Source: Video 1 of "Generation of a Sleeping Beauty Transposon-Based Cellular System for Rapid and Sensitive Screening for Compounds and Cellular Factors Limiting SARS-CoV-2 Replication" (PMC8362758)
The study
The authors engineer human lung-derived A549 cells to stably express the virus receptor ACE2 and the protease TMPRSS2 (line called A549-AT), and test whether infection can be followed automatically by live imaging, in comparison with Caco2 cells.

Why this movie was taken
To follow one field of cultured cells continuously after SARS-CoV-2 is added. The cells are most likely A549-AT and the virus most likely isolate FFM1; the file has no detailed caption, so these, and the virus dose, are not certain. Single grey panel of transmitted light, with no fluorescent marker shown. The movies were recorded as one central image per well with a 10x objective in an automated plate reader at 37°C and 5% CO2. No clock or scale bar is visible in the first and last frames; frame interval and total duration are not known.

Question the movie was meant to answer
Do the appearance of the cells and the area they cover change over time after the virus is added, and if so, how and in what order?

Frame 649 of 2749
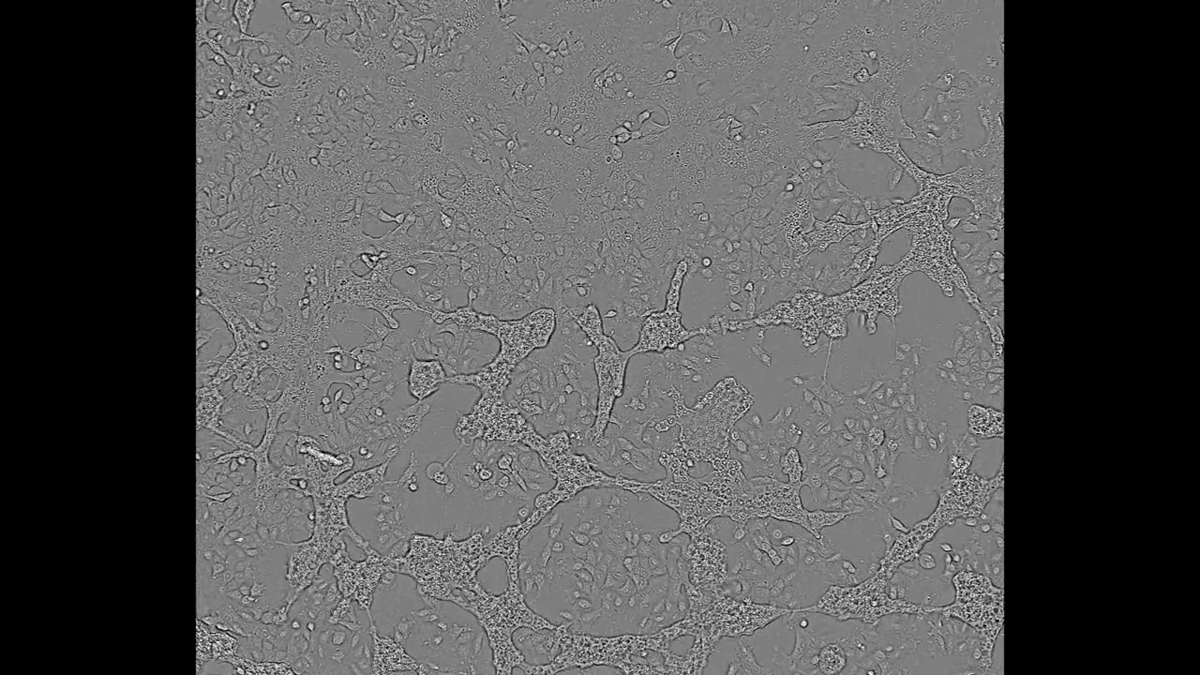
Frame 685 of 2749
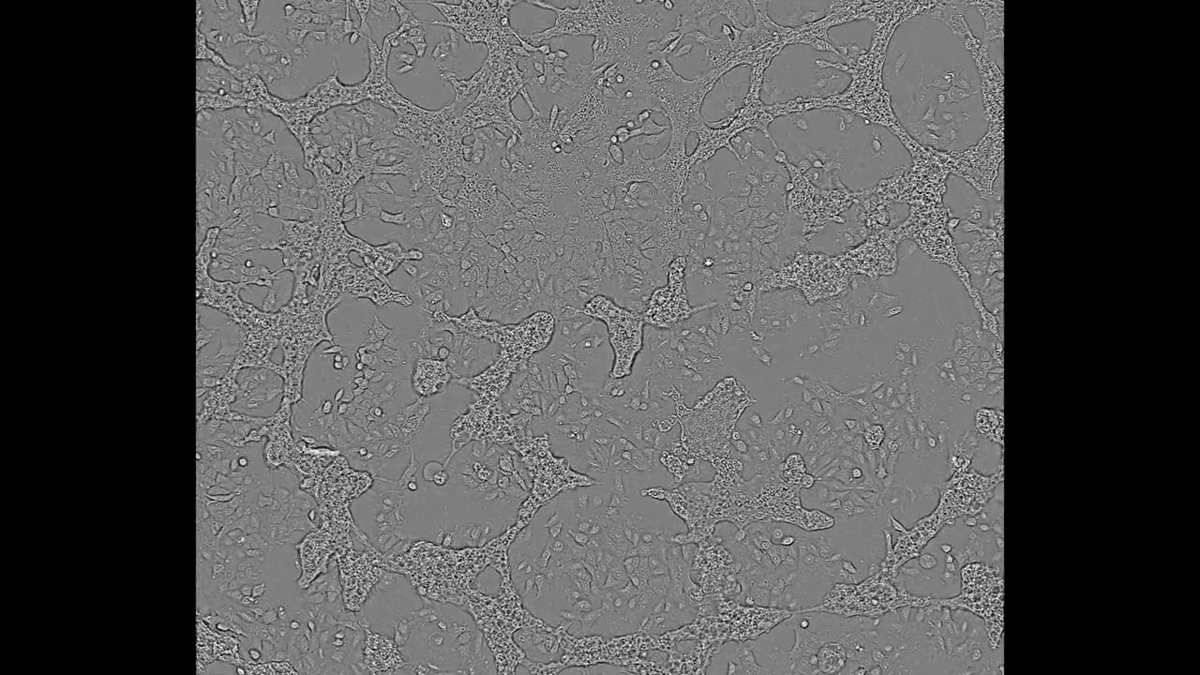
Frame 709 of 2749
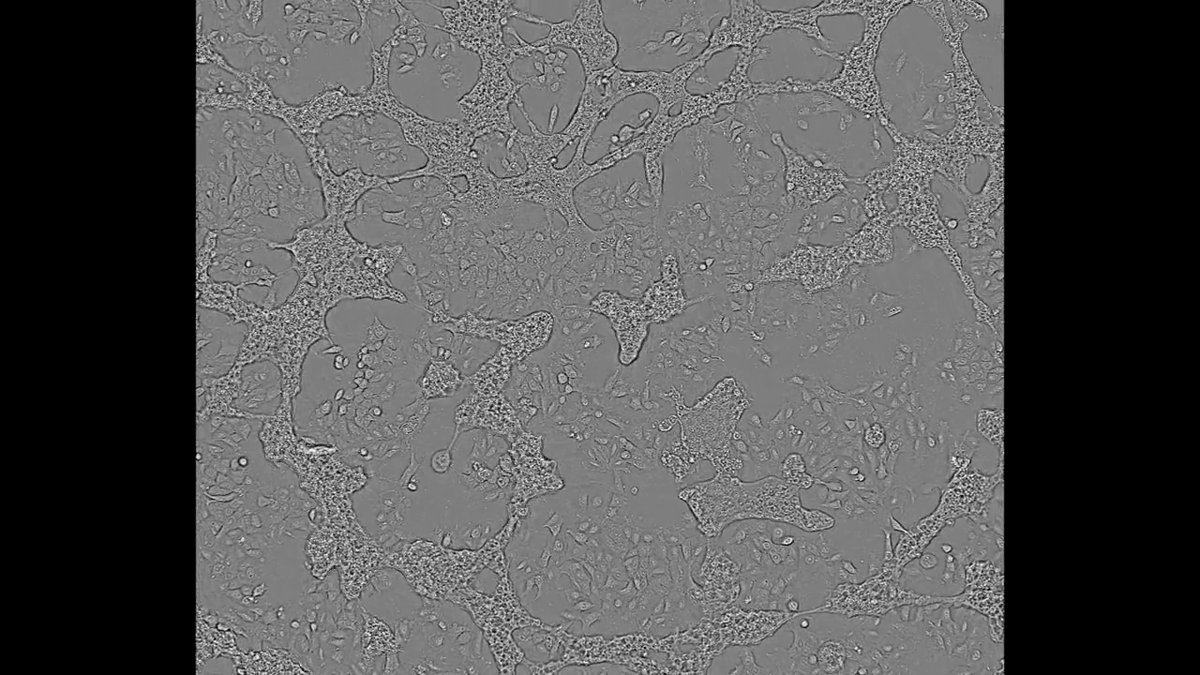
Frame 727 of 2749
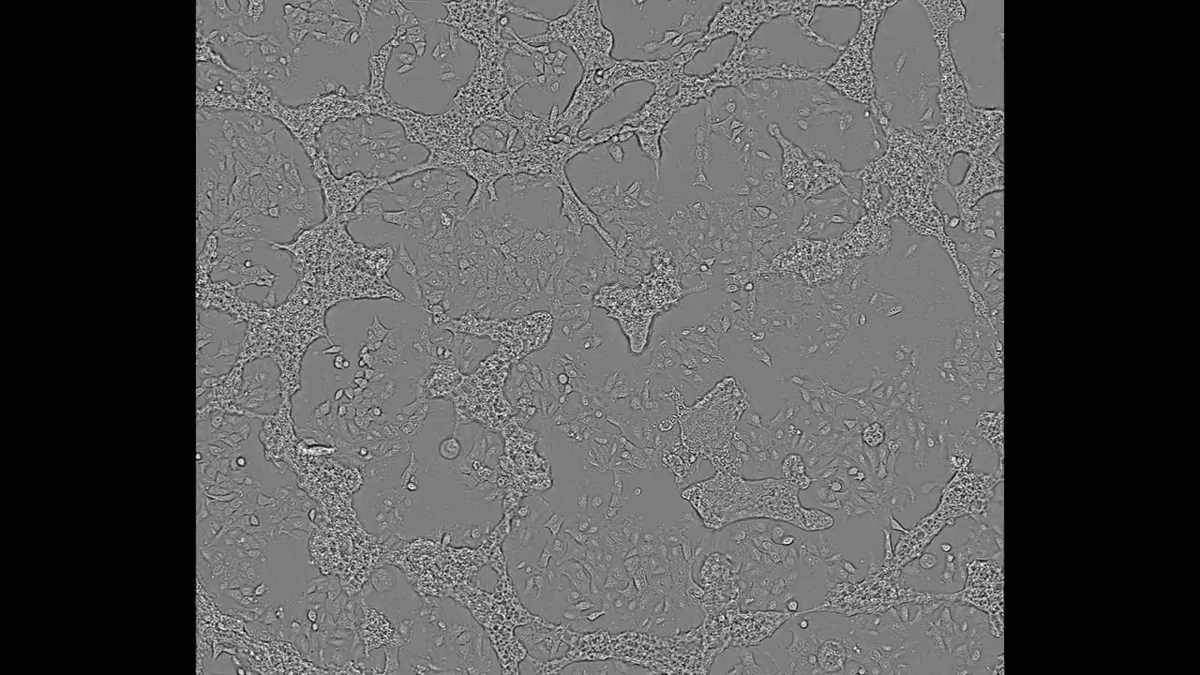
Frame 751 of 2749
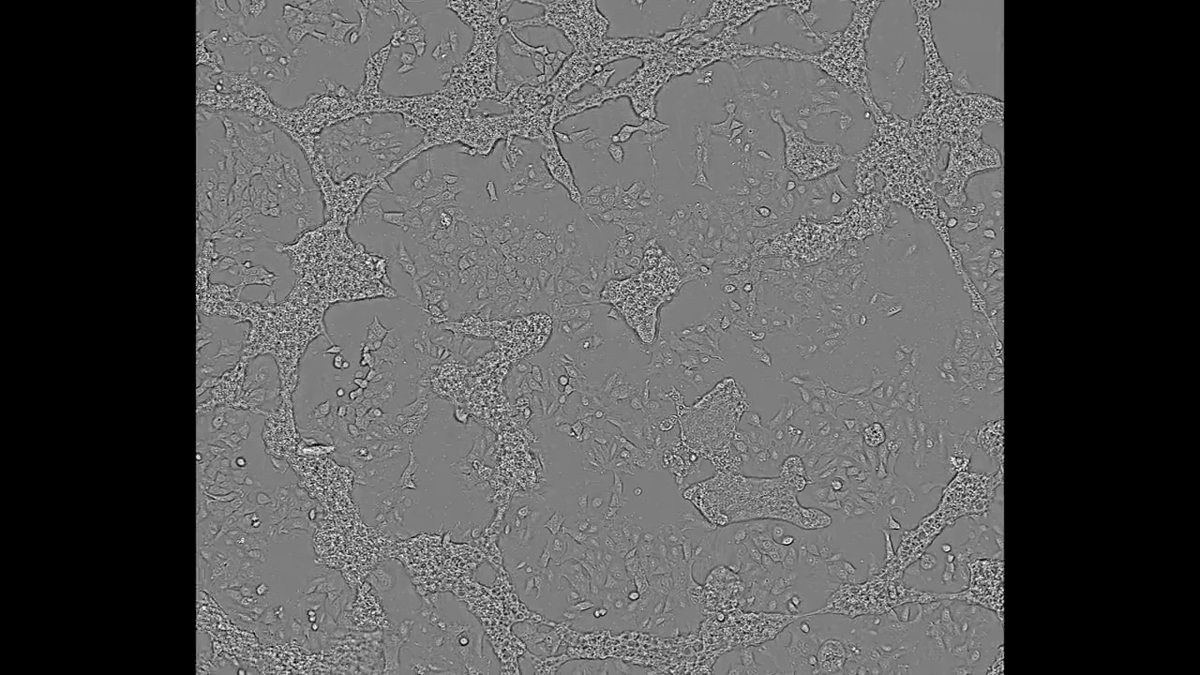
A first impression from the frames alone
Two separate waves of fusion and collapse, with a long interval between them. Seen: most of the flat syncytial sheet collapses by about 727, yet many bordered cells stay spread. These survivors lose borders by about 1777 and collapse mainly after about 2225. A single gradual wave of damage would not leave such a long interval. Inference: the survivors were either infected later, perhaps by virus from the first wave, or fuse less readily because they carry less ACE2 or TMPRSS2. An automated coverage readout would blend two populations into one curve.

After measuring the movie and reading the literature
Virus-fused cells collapse twice, far apart
In one movie of coronavirus-infected lung cells, cell cover is lost in two steps far apart: a fused sheet collapses first, and cells left unfused slowly join and collapse much later, though only in about half of the field.

What cannot be tested comes first. No movie carries a receptor, spike or infection marker, no dose is labelled and no mock movie exists. Why some cells survive the first collapse is therefore open.

What is seen is a two-step loss of cell cover in 1 of 3 movies. Cover falls fast in frames 550-800, slowly for about 1,400 frames, then fast in 2200-2450, with peaks near 700 and 2260 at 3 of 3 thresholds. Tile-by-tile emptying times show the same two humps. Drift is negligible and the video key-frame steps have the wrong sign.

The first reader's title needs narrowing. Collapse comes in two bursts; fusion does not. Separate cell-like blobs fall steadily from about 490 at frame 1001 to 140 at 2101, and borders are vanishing by 1051-1201. This count is approximate and includes cells that die singly. Nor is the second collapse field-wide. All 9 blocks lost area in the first wave, but only 4 of 9 lost more than a fifth in the second, and 4 of 9 lost more during the interval than in the second wave.

Before the first collapse, bordered cells already lie beside or within the flat syncytium. At least 7, chosen by eye in two crops, kept their borders and remained when the sheet withdrew. Others in the same crop were drawn in, and I did not count them, so this shows that contact can fail to fuse a cell, not how often. A spike-bearing syncytium can fuse an uninfected neighbour with receptor, so low ACE2 or TMPRSS2 is my best guess, at about even odds. The supplement shows a sorted population with broad marker spread, and uneven ACE2 within lines is published. Later infection, lost contact and interferon remain possible, alone or together.

Video_2 shows the same order of events, but its waves overlap and further steps follow, so the long gap does not repeat. Caco2-like Video_3 shows one late loss. The paper's FFM1 curves show one main fall, with a slight shoulder at MOI 1, which also counts against the gap being typical; its uninfected curve stays flat. Its B.1.1.7 and P.2 curves do have two steps, which the passages read do not discuss.

The nearest paper I opened, PMC9318744, already treats uneven receptor expression as a limit of A549-ACE2/TMPRSS2 cells. What is left as new is a time course from one field: slow loss of separate cells, then sudden patchy collapse. Reading ACE2-linked dTomato in survivors before infection, beside a viral reporter, would decide the cause.

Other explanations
1. Survivors infected later by first-wave virus (about 25% as main cause; untested). For: infectious virus in supernatant (Suppl. Fig. 3); long lag. Against: at least 7 followed cells stayed bordered beside or within the sheet. Video_2 cannot test it, since its dose is unlabelled. 

2. Reduced contact and patch mechanics (about 15% alone; likely contributes): isolated survivors must spread and meet before fusing, and each new sheet fails on its own. For: steady blob loss but abrupt, patchy area loss, with block peaks from 2151 to 2581. 

3. Interferon-protected bystanders (about 7%; untested). For: the paper calls the line interferon-competent. Against: bordered cells were present before the first collapse. 

4. Culture failure without virus (<3%). Fig. 5A uninfected confluency stays at about 1.0 for about 74 h, though that is not this well. 

5. Focus, drift or compression (<2%).

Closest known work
Nearest: PMC9318744 (opened, passages). An A549-ACE2/TMPRSS2 line lost susceptibility on passage, attributed to reduced and uneven ACE2, and was replaced by a single-cell clone. Same: mixed receptor expression limits infection in nearly the same model. Differs: fixed-time scoring in the passages read, no separated collapses. 

PMC8342525 (opened, passages): heterogeneous, partly heritable ACE2 in HuH7 and Calu-3. Differs: other lines, and no fusion time course in the passages read. 

PMC8384103 (opened): spike/ACE2 syncytia grow and then rupture by pyroptosis in live imaging. Differs: transfected spike, no survivors reported. 

PMC10537736 (opened, passages): real-time impedance curves for SARS-CoV-2 variants; no two-phase collapse in the passages found. 

Left as new: only the time course, in one field, of two separated collapses with steady loss of separate cells between. Title and abstract searches found no such report.

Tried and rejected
Whole-image SD as the damage signal: mixes nuclei clumping with focus and does not isolate wave 2. Whole-file blob count: dominated by nuclei in cords, so only low-roughness ground was used. Frame interval from frame-difference periodicity: inconclusive, so no hours are given. Mapping the file to the 74 h of Fig. 5A: final cover (0.60 at threshold 3) resembles MOI 1 but the shape does not, so the match was dropped. Key-frame steps as cause of the second drop: wrong sign. Not done: single-cell tracking of survivors, and a count of embedded cells that fused.

